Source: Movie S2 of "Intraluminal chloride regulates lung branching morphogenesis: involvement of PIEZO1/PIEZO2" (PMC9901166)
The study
The authors culture lungs from embryonic day 13.5 Sprague-Dawley rats on porous membranes for 4 days. They inject solutions of different chloride content, or chloride channel inhibitors, into the lung lumen on day 0 and day 2, and test how the composition of the fluid inside affects branching, mechanoreceptors, and neuroendocrine and smooth muscle markers.

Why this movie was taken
It documents the injection method at the second injection time, day 2 of culture. A pulled borosilicate glass capillary is used to inject standard solution (a salt, glucose and HEPES solution, the vehicle for the inhibitors). The injected solutions are marked with trypan blue, so blue reports where the solution is. Single panel, a whole explant seen under a stereomicroscope, with no fluorescent marker described. The paper does not explain the red patches in the tissue. No clock or scale bar is visible in the frames supplied, and the frame interval and playback speed are not stated; many frames are repeats.

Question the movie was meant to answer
Where does the dyed solution go when it is injected into a lung explant on day 2 of culture, and how does its distribution change during the recording?

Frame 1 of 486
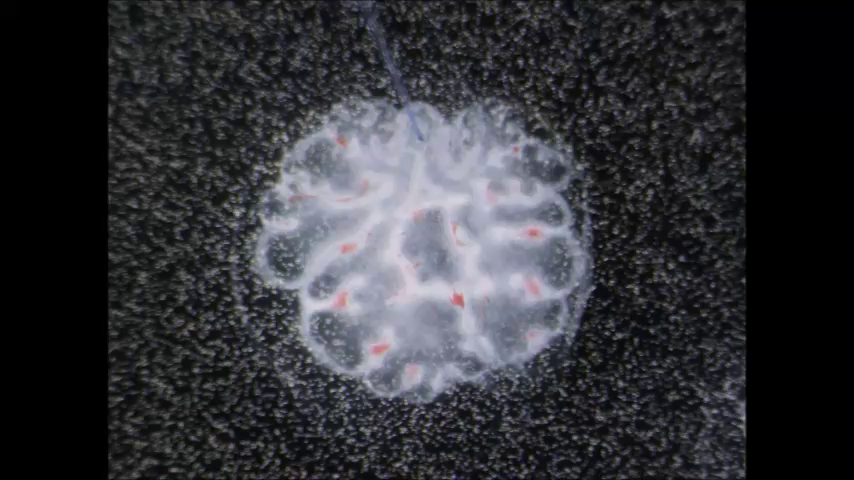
The system is a fetal rat lung explant, two days into culture: a branching epithelial tube, closed off at its bud tips, wrapped in mesenchyme. In fetal lungs generally, the epithelium secretes chloride into the lumen and sodium and water follow, so the airways fill with liquid (PMC4409322). That liquid holds the tree under slight pressure, and airway smooth muscle contractions push it toward the tips (PMC3840017), stretching the buds where branching occurs. The study changes this luminal fluid; here trypan blue marks the vehicle solution, testing whether an injection really enters the lumen and how far the connected airways carry it.

The explant already looks well filled. Broad, translucent sacs reach the rim, where their thin walls let the membrane's speckle show through, and denser pale tissue, probably mesenchyme with compacted epithelial walls, separates them. The small pigmented patches lie mostly in this tissue between the sacs, so they are probably blood left in fetal vessels, though nothing here proves it.

The dye-loaded capillary overlies or enters a domed midline stump between folded lobes, probably the cut trachea; in explants generally, a cut trachea heals closed (PMC4493131). Just beyond its tip two greyer channels diverge as an inverted V, probably the fluid-filled main bronchi, with a pale wedge of wall and mesenchyme between them. Dye is evident only in the capillary, so this appears to be the state before delivery; one still image cannot confirm that the tip is inside the lumen.

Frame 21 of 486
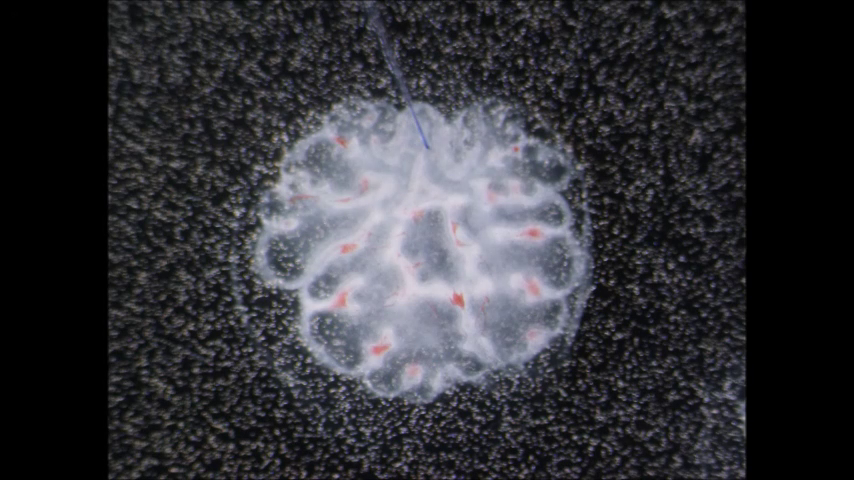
The lung has not yet received the solution: its airways stay free of dye while the capillary advances a short way deeper and swings slightly sideways, each by about 2% of the explant's width. The tip now points toward the fork, on the side of one of the two greyer channels that are probably main bronchi. Trypan blue still ends sharply at the glass tip, with no plume in the lumen and no stain spreading through the mesenchyme, so no delivery or leak is detectable.

The tissue around the tip neither dimples nor is dragged along. Either the tip is still gliding above the lung, or it has already entered and is sliding through fluid or very soft tissue; a view from above cannot separate these. The sacs keep their outlines and breadth, so the epithelial tree shows no sign of losing its liquid. If the wall has been pierced, it is probably sealing around the glass, but an intact wall would look the same. Dye appearing within branch outlines would be the evidence of luminal entry.

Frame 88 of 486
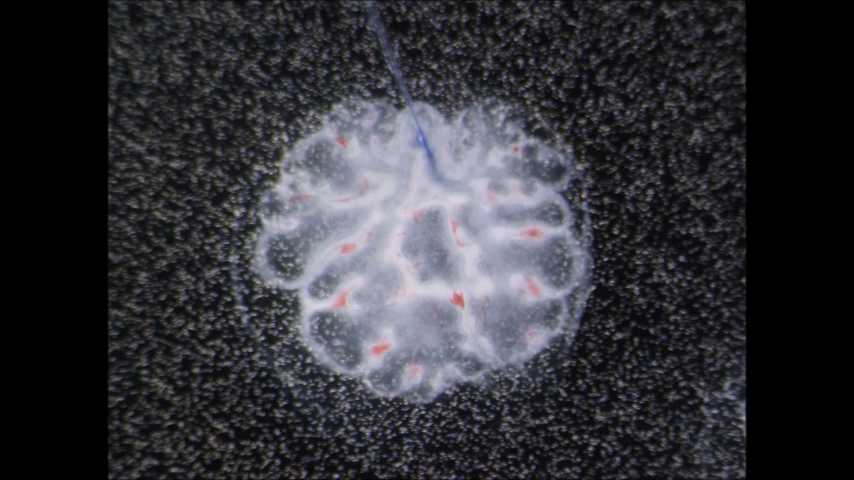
The lung now takes up the solution, and trypan blue begins to mark an airway lumen. For most of the interval the tip only makes small adjustments. Late on, it blurs as if slipping beneath tissue, and dye then appears beyond it as a band broader than the glass. This band bends, fading, into the greyer channel already visible in the tissue. A straight capillary cannot make that curve, and dye in mesenchyme would probably spread as a diffuse patch, so the epithelial wall has probably been pierced and is confining the flow.

A small dyed patch also sits beside the shaft, behind the tip. It could be backflow along the glass, solution filling the airway upstream, or a leak at the puncture.

The distal sacs remain undyed and keep their outlines, so little volume has entered. The dye runs beside the pale wedge and inside one of the grey channels flanking it, which supports reading those channels as the main bronchi.

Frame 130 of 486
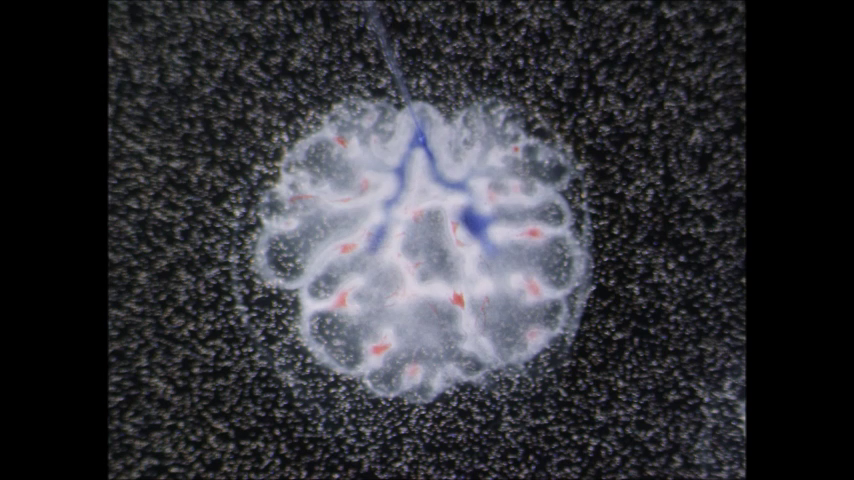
The injected solution is now flowing down both sides of the airway tree, so the lungs share one open, connected lumen. Trypan blue first extends along the limb the capillary points into, then turns back at the fork and descends the opposite limb, outlining an inverted V that is probably the tracheal bifurcation and main bronchi. The patch beside the shaft, which I left open as a possible leak, now looks like this junction filling.

In the first limb, dye reappears past an undyed-looking gap and deepens into a broad pool before trailing distally. The airway probably dips under opaque tissue there and opens into a wider, deeper lumen. The other limb fills more evenly.

Such directed, branching advance fits pressure-driven flow better than diffusion. The tissue between the limbs stays clear, so the epithelium is largely containing the dye. The peripheral sacs remain undyed without obvious swelling; fluid already in them probably delays the dye's arrival.

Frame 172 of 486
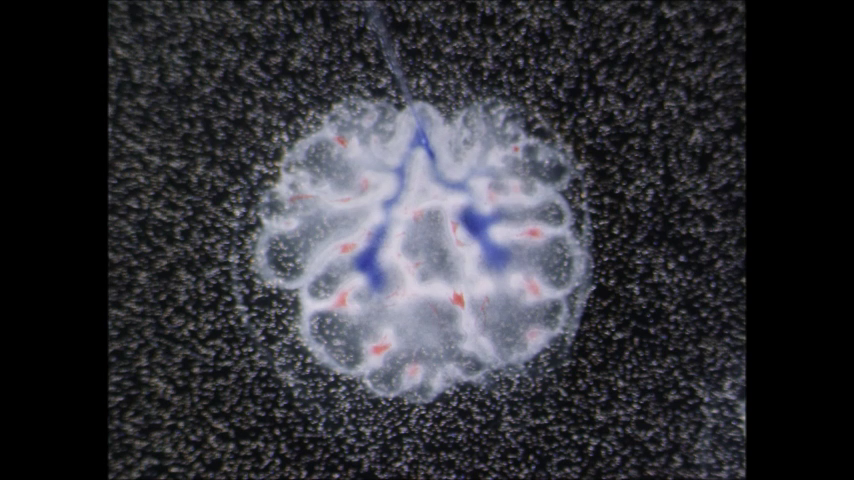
Both lungs are carrying the solution deeper, along their main airways first. In the limb opposite the capillary's heading, which I described as filling evenly, the faint leading end deepens into a pool and then pushes a lobe beyond it. In the other limb, the existing pool bulges sideways while a second one grows downstream. These scalloped edges probably mark the mouths of side branches, where the lumen widens and a deeper column of fluid absorbs more light.

The proximal bronchi keep their narrow calibre, so they act as conduits to wider distal airways. The pale gap in the first limb persists while dye accumulates beyond it, supporting opaque overlying tissue rather than a break in the lumen.

The capillary seems to slip slightly along the first bronchus, yet both sides keep filling. The lateral sacs remain undyed and the lung's outline holds. The blind-ended branches probably exchange their resident fluid slowly, so their share of the added volume need not yet contain dye.

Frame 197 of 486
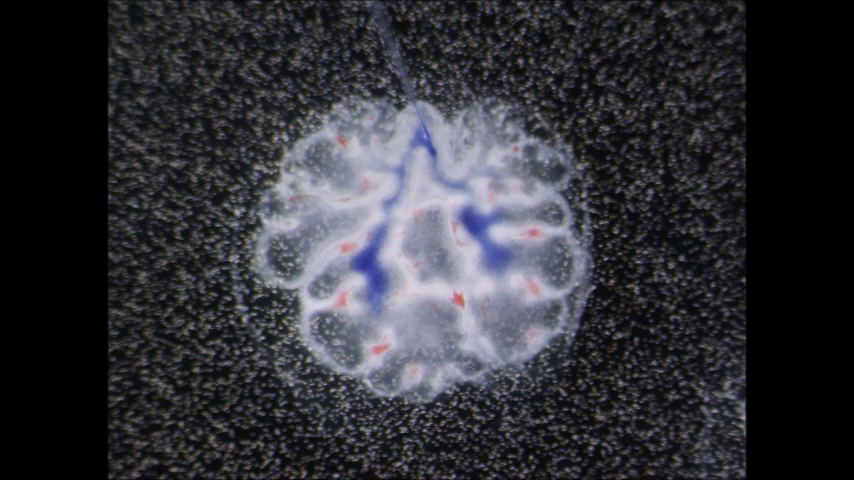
The solution is now advancing mainly in the lung opposite the one the capillary points into, where the axial airway carries trypan blue further distally. Its most distal lobe darkens, then extends a tapering front toward the broad, still undyed sacs beyond. The other lung nearly holds its pattern, with its two pools changing little.

This asymmetry says something about the plumbing. The capillary tip still lies in the first bronchus, so dye is probably passing back around the glass to the fork, which means the glass does not seal that bronchus. In tubes this small, viscosity overwhelms the momentum of a jet, so resistance and wall compliance should set the split more than the capillary's aim. The advancing side probably offers the easier path for now, although deeper tissue could hide progress in the other.

The lateral sacs remain undyed and the explant does not visibly swell, so dye delivery remains mostly axial.

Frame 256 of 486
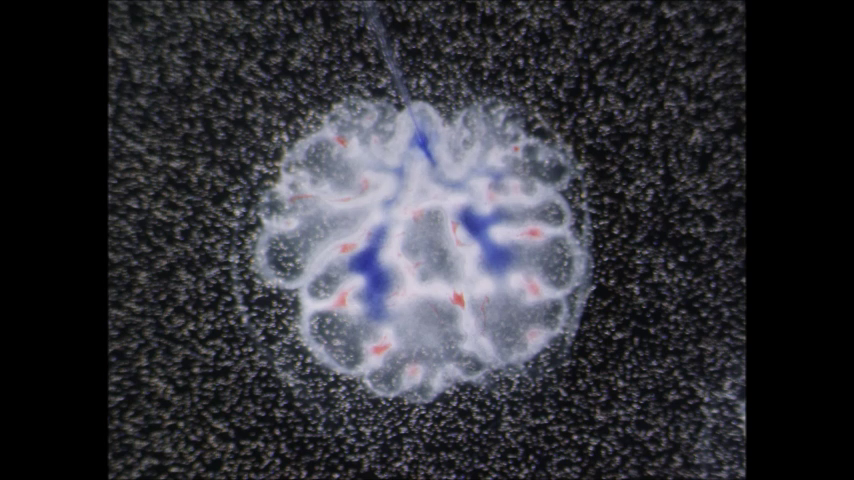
The distal airways keep taking up solution while the bronchi that feed them pale. In the lung opposite the capillary's heading, the axial pool darkens and lengthens toward the undyed sacs, and its dyed area grows by about a third; the other lung's pools gain more modestly. This gain is several times larger than the dye lost from the bronchi, so the capillary must still be delivering.

Dye density falls by roughly half in the bronchus of the advancing lung and by about a quarter in the other, yet the dyed columns keep nearly the same width and their walls do not visibly move. The bronchi are therefore probably carrying a thinner or more dilute stream as injection slows. Flattening in depth by wall recoil or smooth muscle tone could look similar from above; other fetal lung explants show airway peristalsis (PMC3840017), but no wall movement shows it here.

Some solution also seems to escape the lumen. A faint patch appears beside the shaft at the fork, then a pale stain spreads over the wedge between the bronchi. Both extend outside the channels, so a small leak into mesenchyme at the puncture is likely, although solution on the tissue surface would look alike.

Dye also begins to enter the cranial side branch of the lung the capillary points into. The peripheral sacs remain undyed, without obvious swelling.

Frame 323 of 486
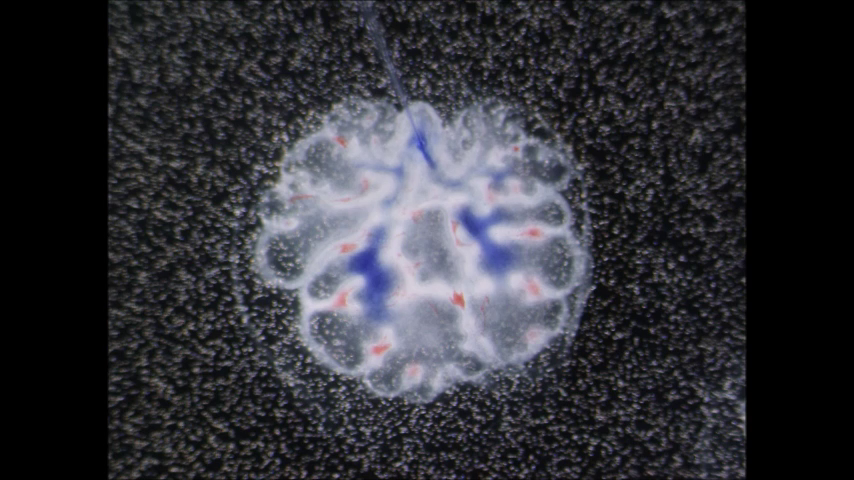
The lungs are receiving solution much more slowly now, but the dye is still being redistributed. The axial pool opposite the capillary's heading is nearly steady. In the other lung the proximal part of the axial pool pales while its distal part deepens, so solution is moving outward along that airway.

The clearest gain is in the cranial side branches. On the side the capillary points into, the branch nearly doubles its dye; on the opposite side a thin thread lengthens from the bronchus and starts to form a small pool at its end. A gradual, one-way advance fits weak pressure-driven flow, with mixing possibly helping.

The main bronchi stay pale but do not close, and the sac walls hold still. This interval therefore gives no support to a passing contraction, although a slow contraction cycle could fall outside the recording.

The faint stain around the fork covers slightly more tissue, both beside the shaft and over the wedge between the bronchi. That favours a slow, minor leak at the puncture, while the darker patch on the shaft shifts partly because the capillary moves. The peripheral sacs remain undyed.

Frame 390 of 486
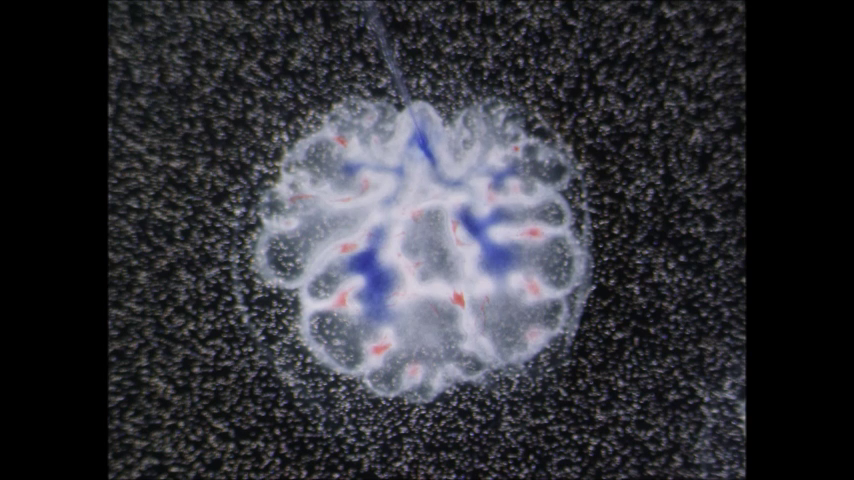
The lungs are still sending solution into their cranial side branches. In the lung opposite the capillary's heading, the thin dyed thread lengthens toward the cranial sac and its faint end deepens into a small pool, roughly quadrupling its dye. The matching branch in the other lung, which began filling earlier, gains proportionally less.

The source is probably the capillary. Total dye in the airways goes on rising, the dyed column along the shaft becomes darker and longer, and the first bronchus, pale until now, begins to darken again. The axial pool in the opposite lung holds steady, giving no sign that it drains back. In the lung the capillary points into, the proximal part of the pool keeps paling, but its distal part gains a similar amount, so that dye has probably moved outward rather than back to the fork.

The gradual, one-way advance fits low-pressure flow, with no visible pulse or wall movement to indicate contraction. Slight movement of the glass accounts for some of the change at the fork. The cranial sacs themselves remain largely undyed, probably because their resident fluid is displaced or diluted only slowly.

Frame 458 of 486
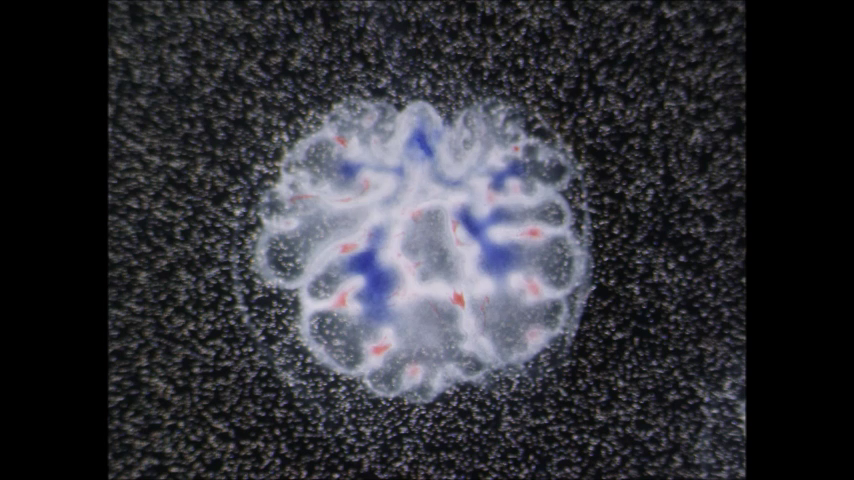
The airways keep most of the injected solution when the capillary is withdrawn, about nine frames before the end of this interval. Until then a slow trickle deepens the dye in both cranial side branches, most clearly on the side the capillary pointed into, where the main bronchus also darkens. After withdrawal that bronchus pales slightly, which supports the capillary as its supply.

Both large distal pools keep their outlines, so the tree is not emptying through the puncture. The hole is probably largely closed by soft tissue, or luminal pressure is too low to drive much fluid out, and narrow bronchi would also resist backflow.

Retention is not perfect. Once the glass leaves, the faint stain beside the fork strengthens, and by the last frame a thin dyed streak reaches the outer edge of the stump, in the cleft beside the folded lobe. Some solution has therefore probably escaped along the needle path or over the surface.

A compact dyed patch stays at the fork, so the dark column was not only solution inside the glass. It probably marks the junction lumen plus solution in surrounding mesenchyme, or trypan blue taken up by cells damaged at the puncture. The peripheral sacs remain largely undyed.

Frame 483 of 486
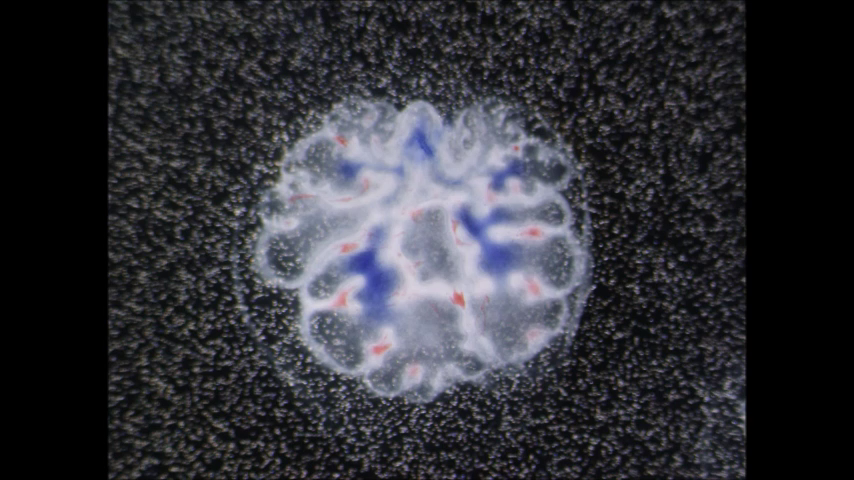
The airways keep the solution after the capillary has gone, except at the fork, where dye slowly thins. The patch there pales to a dark streak, lying where the needle was, within a broad faint halo that does not shrink. At the same time the thin streak beside the stump persists and darkens in the outer cleft. Dye is therefore probably spreading out of the fork into surrounding mesenchyme and leaking slightly through or along the puncture, rather than being squeezed onward. The dark streak may be the remaining lumen or cells stained along the needle track.

The leak looks minor, because the distal pools hold their outlines and intensity and both cranial side branches keep theirs, with only a slight further gain. The distal tree therefore shows no sign of draining back toward the hole.

By the end, dye lies in the axial airways and proximal side branches of both lungs, but hardly in the peripheral sacs. Luminal delivery is therefore well supported, but the buds would probably meet the new solution only later, diluted by their resident fluid, as mixing or airway contractions carry it outward.

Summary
The explanted fetal lungs behave as one fluid-filled, branching epithelial tube with blind ends, surrounded by mesenchyme. Times are frame numbers only, because no interval is given. At frames 1–21 the airways contain no recognisable dye. By frame 88 solution enters a lumen, and by frame 130 it runs from the fork into both main bronchi. Through frames 172–256 it collects in wider axial airways, advancing later and further in the lung opposite the capillary's heading. About four fifths of the final dye signal is in place by frame 256.

Between about frames 150 and 256 the bronchi pale while the axial pools grow, with little change in dyed width, so a weaker or more dilute stream is more likely than closure. A slow trickle then continues until the capillary is withdrawn at about frame 449. It fills the cranial side branches, from about frame 197 on the side the capillary points into and mainly after frame 323 on the other. The pools stay in place through frame 483. The distribution probably reflects airway resistance, wall compliance and resident fluid. The peripheral sacs remain largely undyed, without obvious swelling.

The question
The dyed solution enters the airway lumen and spreads through both lungs: from the fork into the main bronchi (frame 130), then the axial airways (frames 130–256), and gradually the cranial side branches (about frame 197 until withdrawal). The bronchi lose much of their dye by frame 256, and the first one darkens again modestly before withdrawal. The distal pools remain afterwards (frame 483).

The movie answers this clearly for the larger airways, because the dye follows branches and leaves the tissue between them largely clear. It answers only partly for the bud tips: the peripheral sacs hardly stain, and dilute or deep dye could be missed. A minor leak near the fork is likely: a faint stain spreads beyond the channels from about frame 212, and after withdrawal a thin streak reaches the outer edge of the stump. Injected volume, pressure and later mixing are not shown.

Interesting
1. The bronchi pale after filling without visibly closing, while the distal pools persist even after withdrawal. The bronchi may act as narrow resistors that help retain fluid. I am confident of the dye loss but unsure of the cause: dilution, weaker flow or flattening in depth. Measuring lumen depth and pressure with and without a smooth muscle relaxant would separate dilution from muscle tone and passive recoil.

2. The cranial branches fill late, mostly after the axial pools have nearly stabilised, and one side starts well before the other. Their entrances may have higher resistance, so they fill slowly under weak flow. The order is clear, but the mechanism is speculative. Repeated injections at controlled pressure, with three-dimensional airway imaging, would test it.

3. The peripheral sacs remain mostly undyed, so bud epithelium may meet a changed chloride concentration late and diluted, although pressure could reach it sooner. I am fairly confident about delayed dye arrival, but chloride diffuses faster than trypan blue. Fluorescent tracers of different sizes, plus a chloride sensor, could follow exposure over the hours after injection.

